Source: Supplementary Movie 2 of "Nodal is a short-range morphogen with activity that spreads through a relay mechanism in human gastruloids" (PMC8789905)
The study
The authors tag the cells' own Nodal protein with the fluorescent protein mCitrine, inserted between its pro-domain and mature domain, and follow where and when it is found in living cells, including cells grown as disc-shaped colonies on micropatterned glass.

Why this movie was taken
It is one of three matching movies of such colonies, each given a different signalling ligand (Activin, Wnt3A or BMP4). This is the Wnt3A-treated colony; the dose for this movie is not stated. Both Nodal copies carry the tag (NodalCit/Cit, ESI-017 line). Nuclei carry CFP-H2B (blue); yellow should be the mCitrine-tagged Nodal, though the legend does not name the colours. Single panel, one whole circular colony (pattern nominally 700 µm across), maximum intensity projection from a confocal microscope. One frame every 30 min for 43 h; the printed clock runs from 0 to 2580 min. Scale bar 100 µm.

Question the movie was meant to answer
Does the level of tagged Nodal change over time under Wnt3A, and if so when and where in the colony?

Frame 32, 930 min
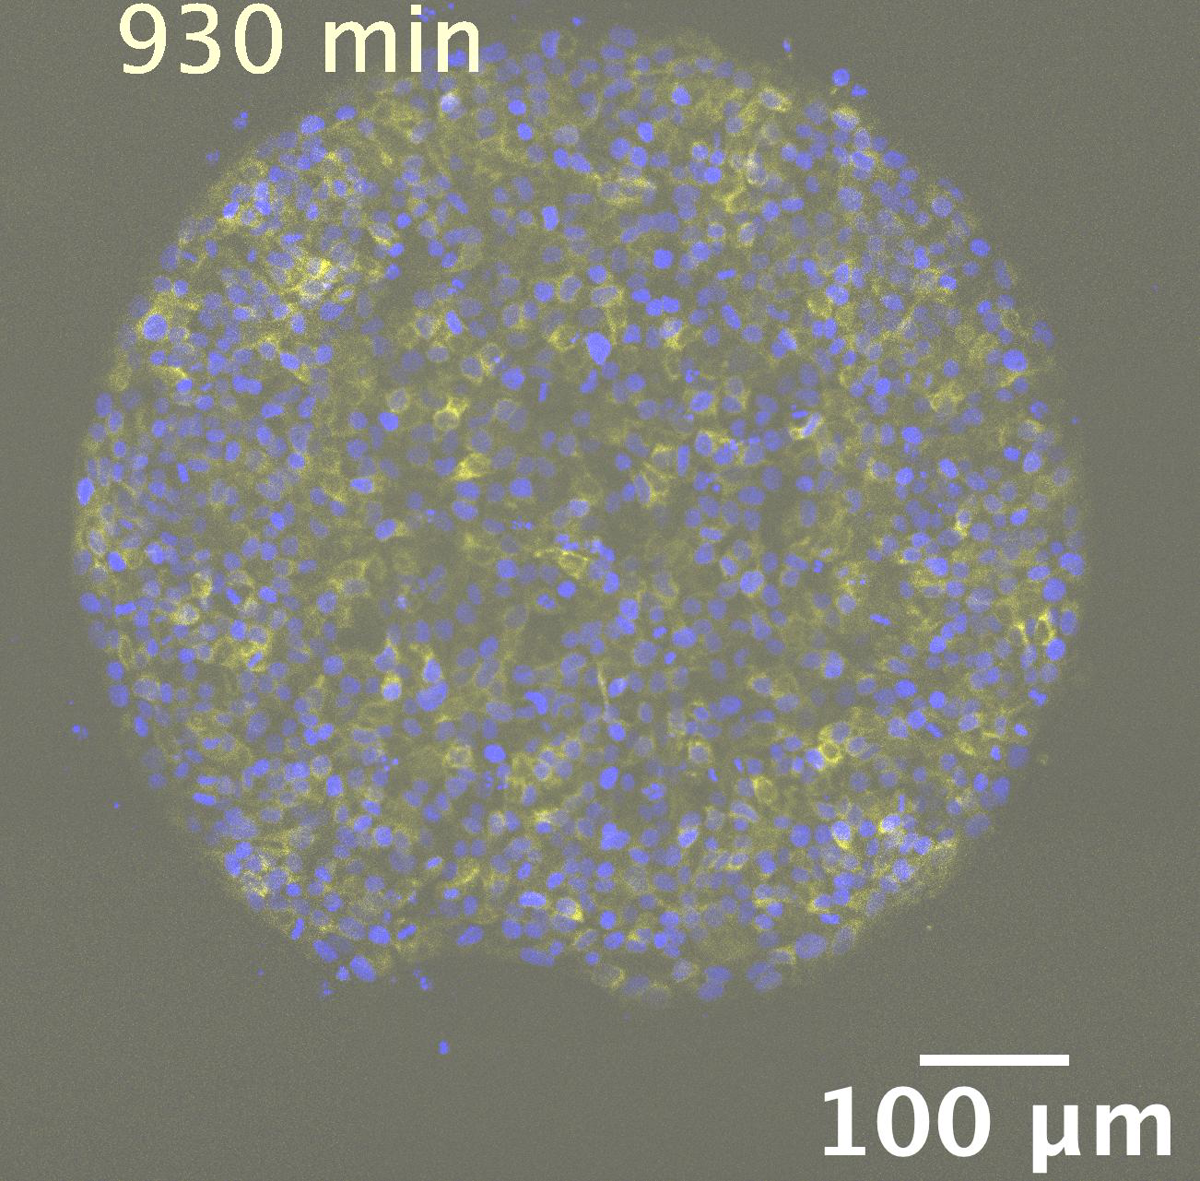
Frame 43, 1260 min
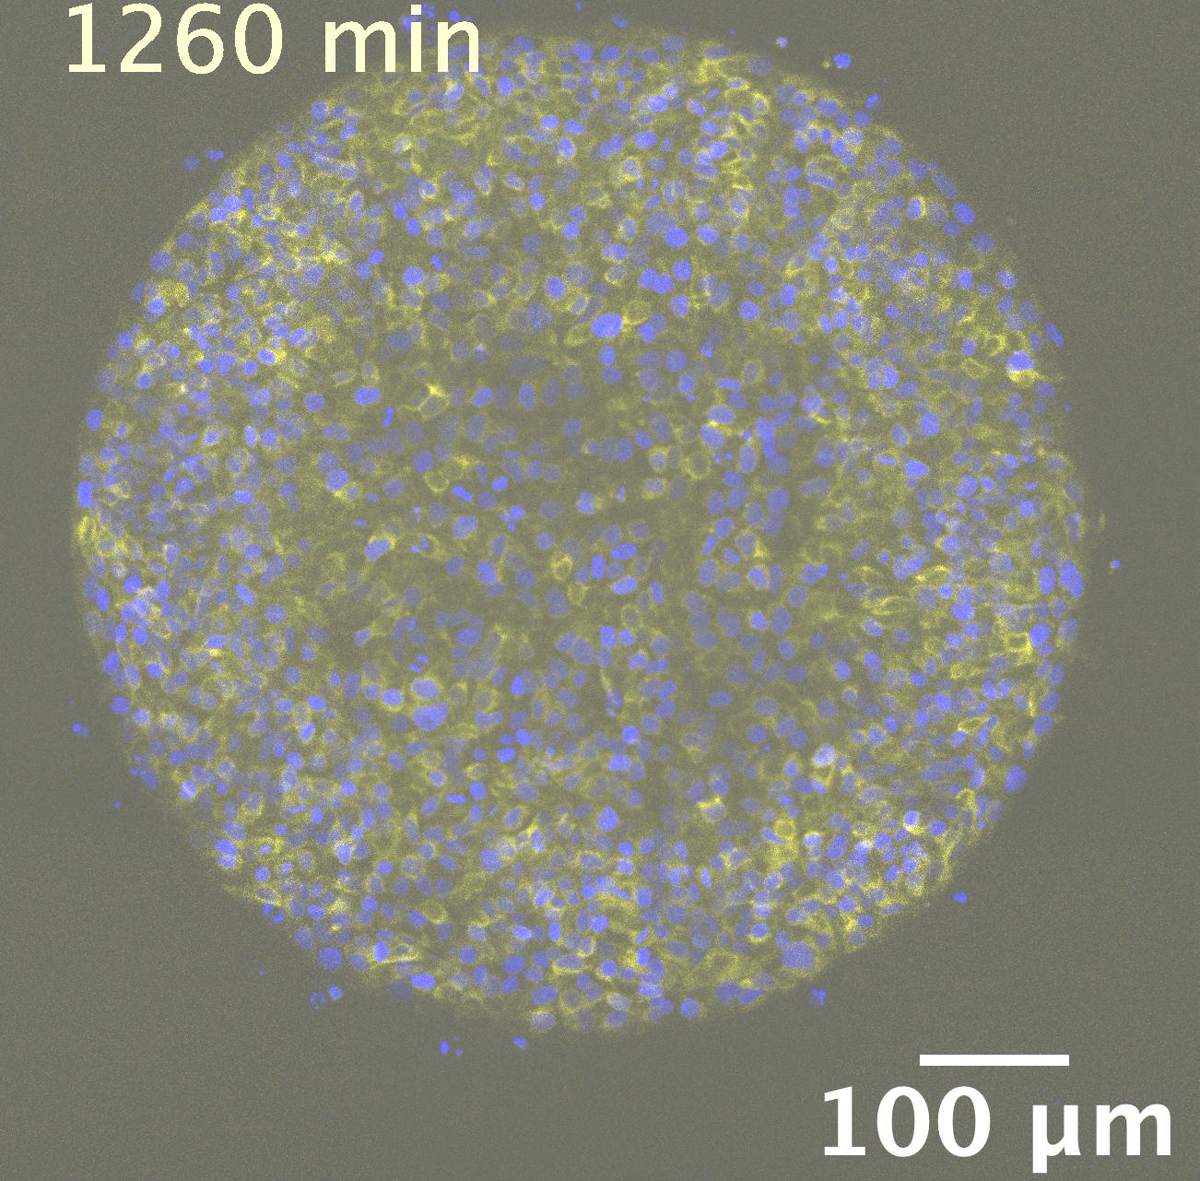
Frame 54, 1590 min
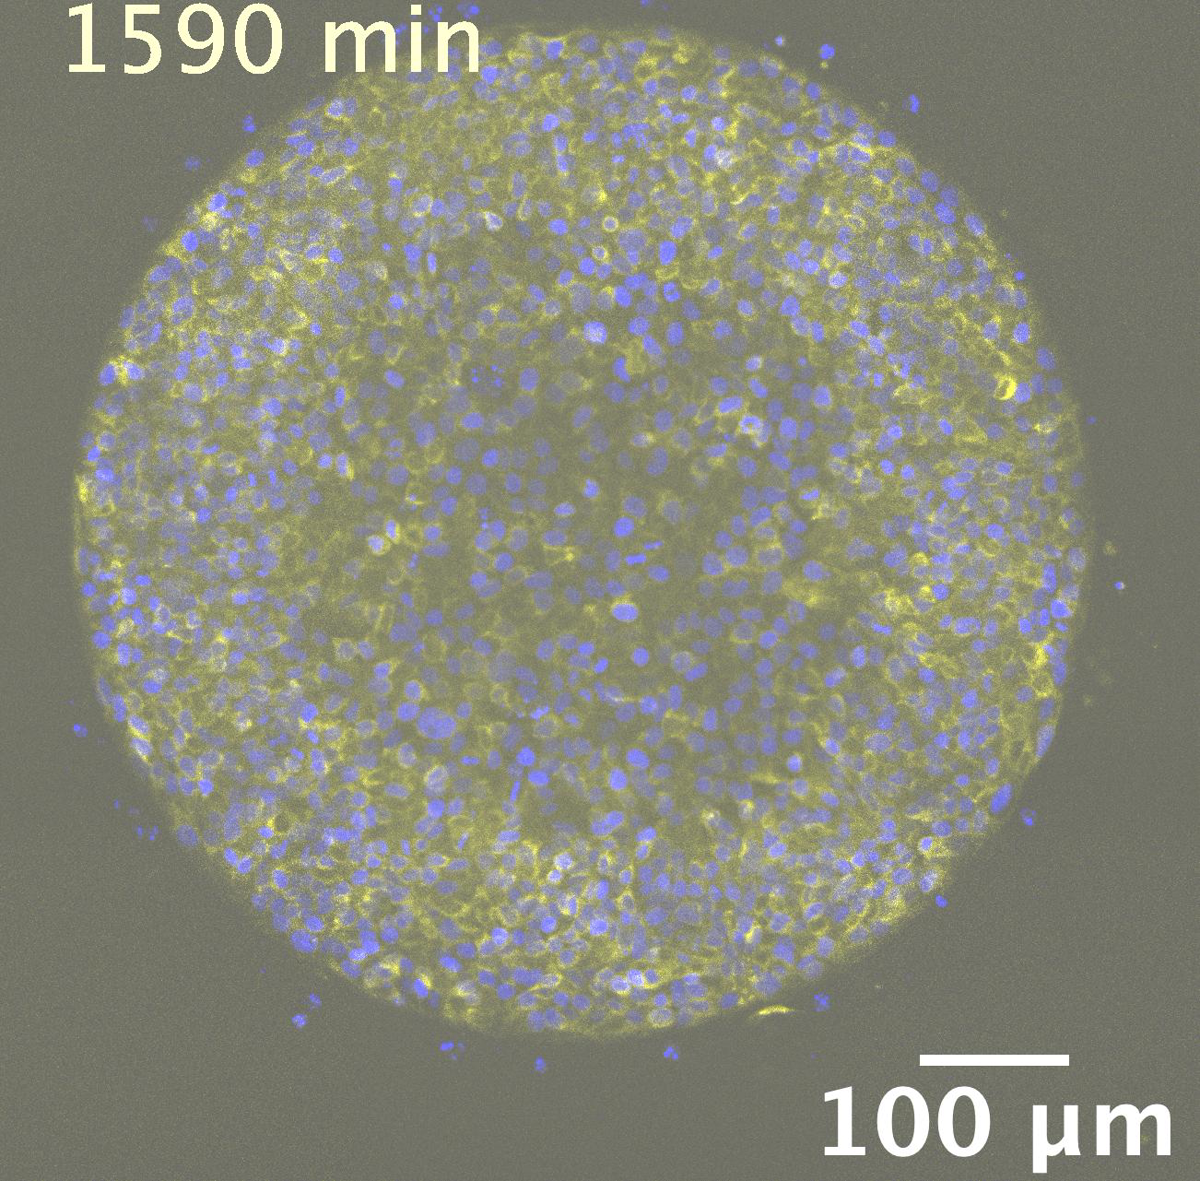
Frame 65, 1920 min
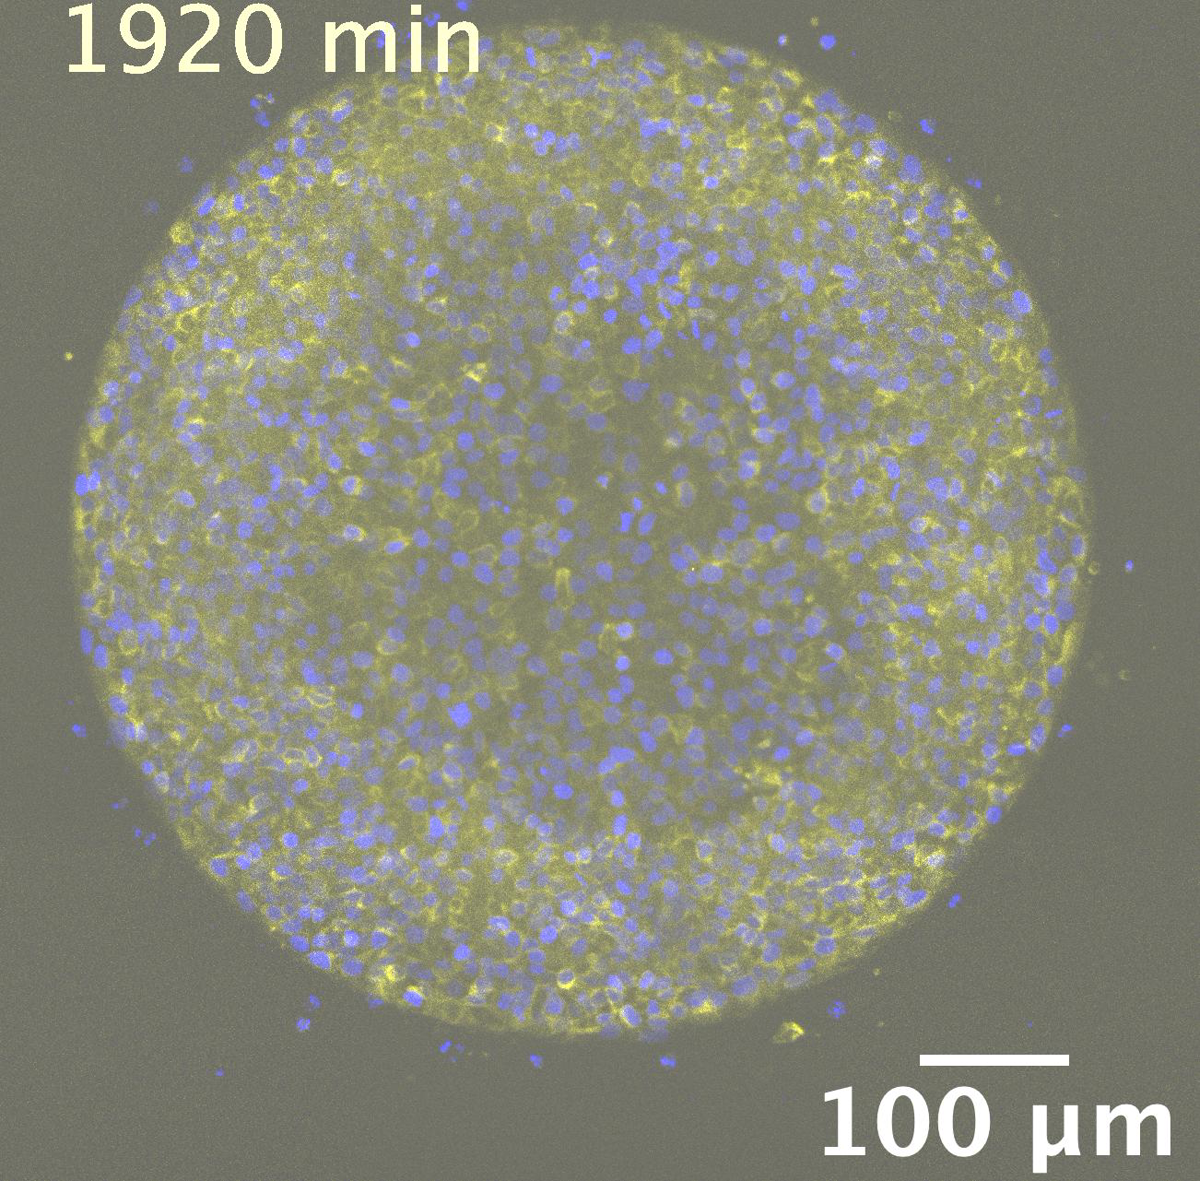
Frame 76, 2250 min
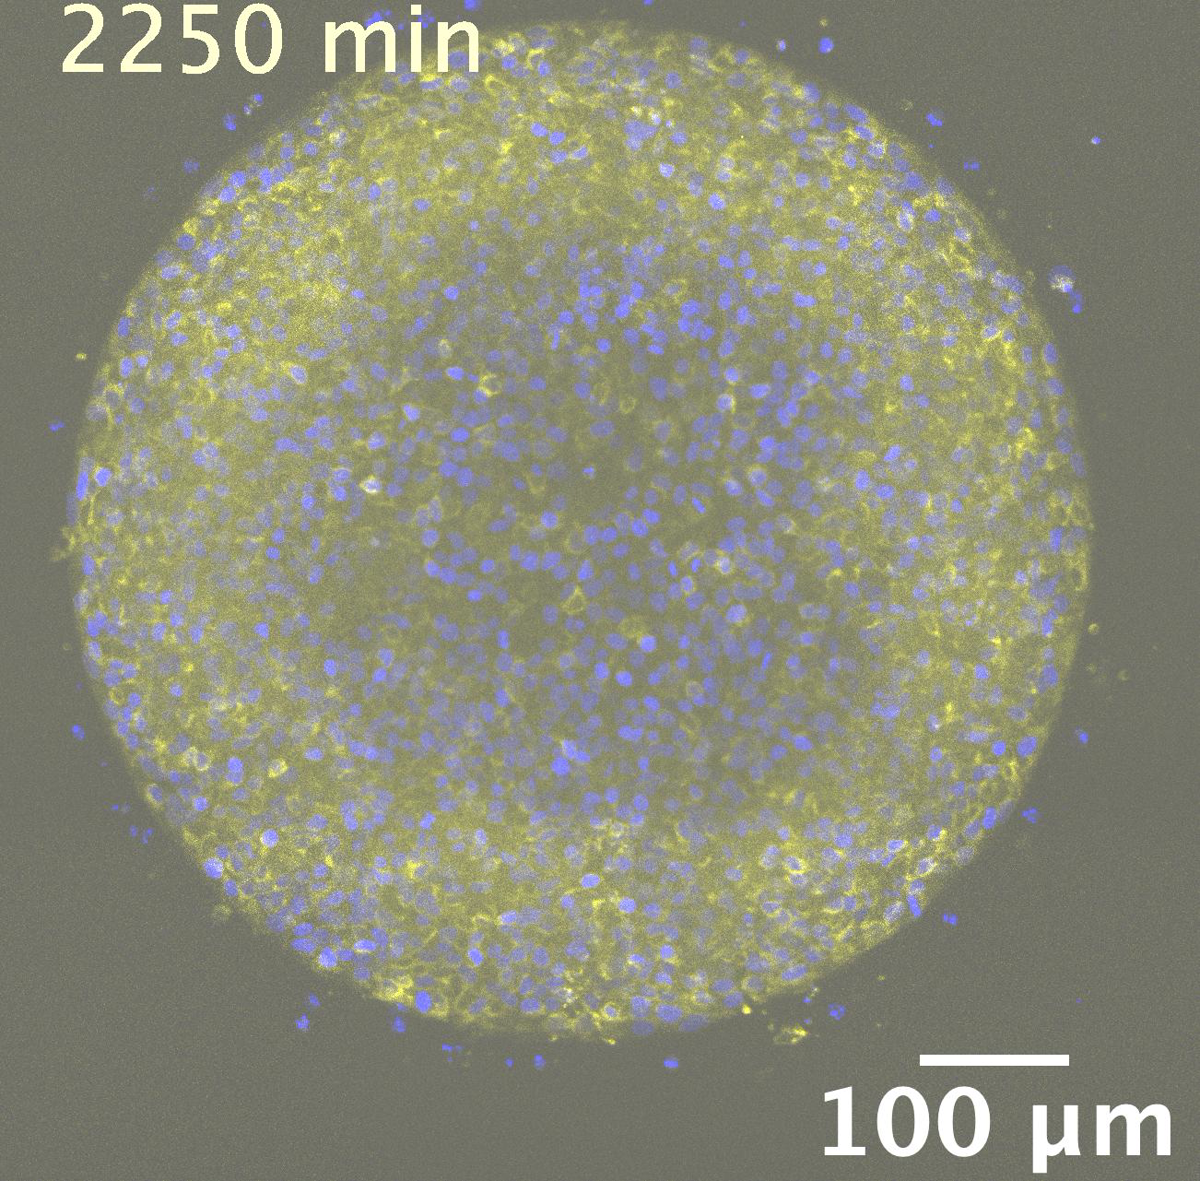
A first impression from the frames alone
Core cells give up Nodal they had already accumulated, while the outer zone keeps gaining behind a stationary, ragged border. Seen: perinuclear mCitrine rims are scattered across the whole disc, core included, at 660-930 min. They thin out in the core from about 1600 min and are nearly absent by 2580 min, while outer signal keeps rising and the inner border does not move inward. Core nuclei stay sharp and become more crowded, so neither blur nor falling cell density explains the core loss well. Known from other work: Wnt responses in such colonies can move inward from the edge, and LEFTY and DKK1 can restrain them. Inference: the ring is made partly by restricting an initially colony-wide competence, not only by inducing at the edge or relaying inward. NODAL shut-off, faster secretion or loss of producers could each do this.

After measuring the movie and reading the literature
Colony core stops gaining Nodal, not emptied
In one disc of human stem cells given Wnt3A, tagged Nodal first rises everywhere, then levels off in the middle while the outer band keeps rising; the bright outlines around middle cells fade, but the total signal in the middle falls little if at all.

Limits first: this is one Wnt3A colony seen as projections. The tests that would settle cause (cells followed in 3D, NODAL transcripts, replicate and untreated colonies) cannot be run here.

Nodal is a secreted signal that helps set up the germ layers. The first reader saw tagged Nodal outline cells across the disc, saw the outlines thin in the middle, and concluded that core cells give up Nodal they had stored.

The thinning is real. Nodal rises at a similar rate at all radii to 570 min. Core outlines then peak and halve: 57.7 to 25.2 per frame, lower in 11 of 12 sectors, while the outer band loses only about a sixth. Nuclei stay sharp, so blur is a poor explanation, and flow is slow and finally inward. Two per-nucleus measures speak against a strong loss: the bright-ring fraction shows no steady fall and the brightest rings barely dim.

The stronger claim, loss of stored Nodal, is not shown. Core total changes by -0.57 levels from 1590 to 2550 min (interval -1.55 to +0.54; 5 sectors up, 7 down), while the outer band gains 13.4. Measured from the frame-74 peak the core does drop 9%, and ring light leaking inward could hide a fall of up to about 20% (rough bound). The zone just inside the border gains, and a fixed-brightness contour moves inward from 106 to 169 um; only the half-level border is still.

The core becomes more crowded, so signal per nucleus falls about 30% there and nearly doubles outside. Core rim cells that could be followed (24 of 43 and 20 of 36) lose contrast but keep about nine tenths of local signal per six hours; the cells lost from tracking are unknown. The simplest account is induction everywhere, then a stop in net gain in the core with dilution. That is inference; active shut-off remains possible.

The paper already plots the main part: a colony-wide rise and core plateau under Wnt3A, averaged over three colonies, and a flattening or falling Wnt3A response in ordinary culture. Its text does not comment. Activin gives a late fall at mid radius but keeps core outlines, and BMP4 has almost none, so the core outline loss repeats in neither. Even-then-outer NODAL expression under a Wnt activator is in print (PMC11664173). What is left is a small unreplicated point: outlines fade in the core at level mean signal.

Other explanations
1) Active withdrawal (NODAL shut-off with clearance or secretion in core cells), the first reader's reading: about 0.25. For: fewer rims, lower contrast in tracked cells, lower signal per nucleus, 9% late drop. Against: flat total from 1590 min; no rise in the empty corner. 2) Real core fall hidden by out-of-focus ring light: about 0.15, overlapping rival 1. Bounding test: even if all late core signal in BMP4 were leakage (core/ring 0.18), the 13.4 outer gain would hide at most about 2.4 levels, so a core fall of up to roughly 3 of 15 levels (about 20%) is not excluded. The ring shapes differ, so this bound is rough. Glow outside the edge reaches 6.4 at 0-25 um and 2.8 at 25-50 um. 3) Producers moving outward: under 0.05. Core flow +1.29 um/h at first, then +0.75, +0.18, -0.85; tracked core rim cells moved a median 8.7-13.8 um outward in 6 h early, 3.4 um inward late, against a border more than 50 um away for most core cells. Mid-zone flow was +2.75 um/h early, then inward. 4) Blur: unlikely (nuclear contrast unchanged), though thickening that affects yellow alone is not excluded. 5) Rims masked by haze: partial at most; frame-45 rims added to the smooth frame-87 field give 61 of 64 peaks at full strength, 35 at 0.75x, 13 at 0.5x, so a moderate dimming of all rims fits as well as loss of some. 6) Bleaching: not testable.

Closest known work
Nearest: PMC11664173 (opened at passages): human ES micropatterns with the Wnt activator CHIR plus FGF; NODAL expression is even at 12 h, highest at the periphery by 24 h, spreading slightly inward at 1 uM and to the centre at 2 uM; extinguished rapidly at high dose. Same: colony-wide start, then outer-high. Differs: CHIR/FGF, fixed NODAL expression, 500 um colonies, no live protein. Left as new: only that bright rims thin in the core while mean signal stays flat, in one colony. PMC6814242 (opened at passages): BMP4-started inward WNT and NODAL waves with little cell movement. PMC6398983 (opened at passages): transient SMAD4 response to Activin/Nodal. PMC8789905 (source, opened): Figs 1b, 1c; Lefty transient at the front. Other searches gave nothing closer; they cover open papers only.

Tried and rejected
Automatic colony masks misplaced centres; geometry was set from the frames. A flow script failed on a library argument and was rewritten; a known shift was recovered exactly. Forward-only tracking of bright rims is biased by choosing bright cells and was replaced by forward/reverse tracking. Per-nucleus bright-ring fraction was noisy in the core (0.010-0.075) and even showed no clear late fall until the last frame, so it does not support the rim loss. Core ring 95th percentile likewise did not fall (39.6 at 1590 min, 36.0 at 2550 min). The Activin core drops abruptly near 28-29 h (26 -> 20), possibly an acquisition step, so it was not used as a replicate. Corrections to my first draft: 5 sectors up and 7 down, not '6 up or near flat'; glow beyond the edge is 2.8 at 25-50 um; early core and mid drift exceeds 1 um/h.

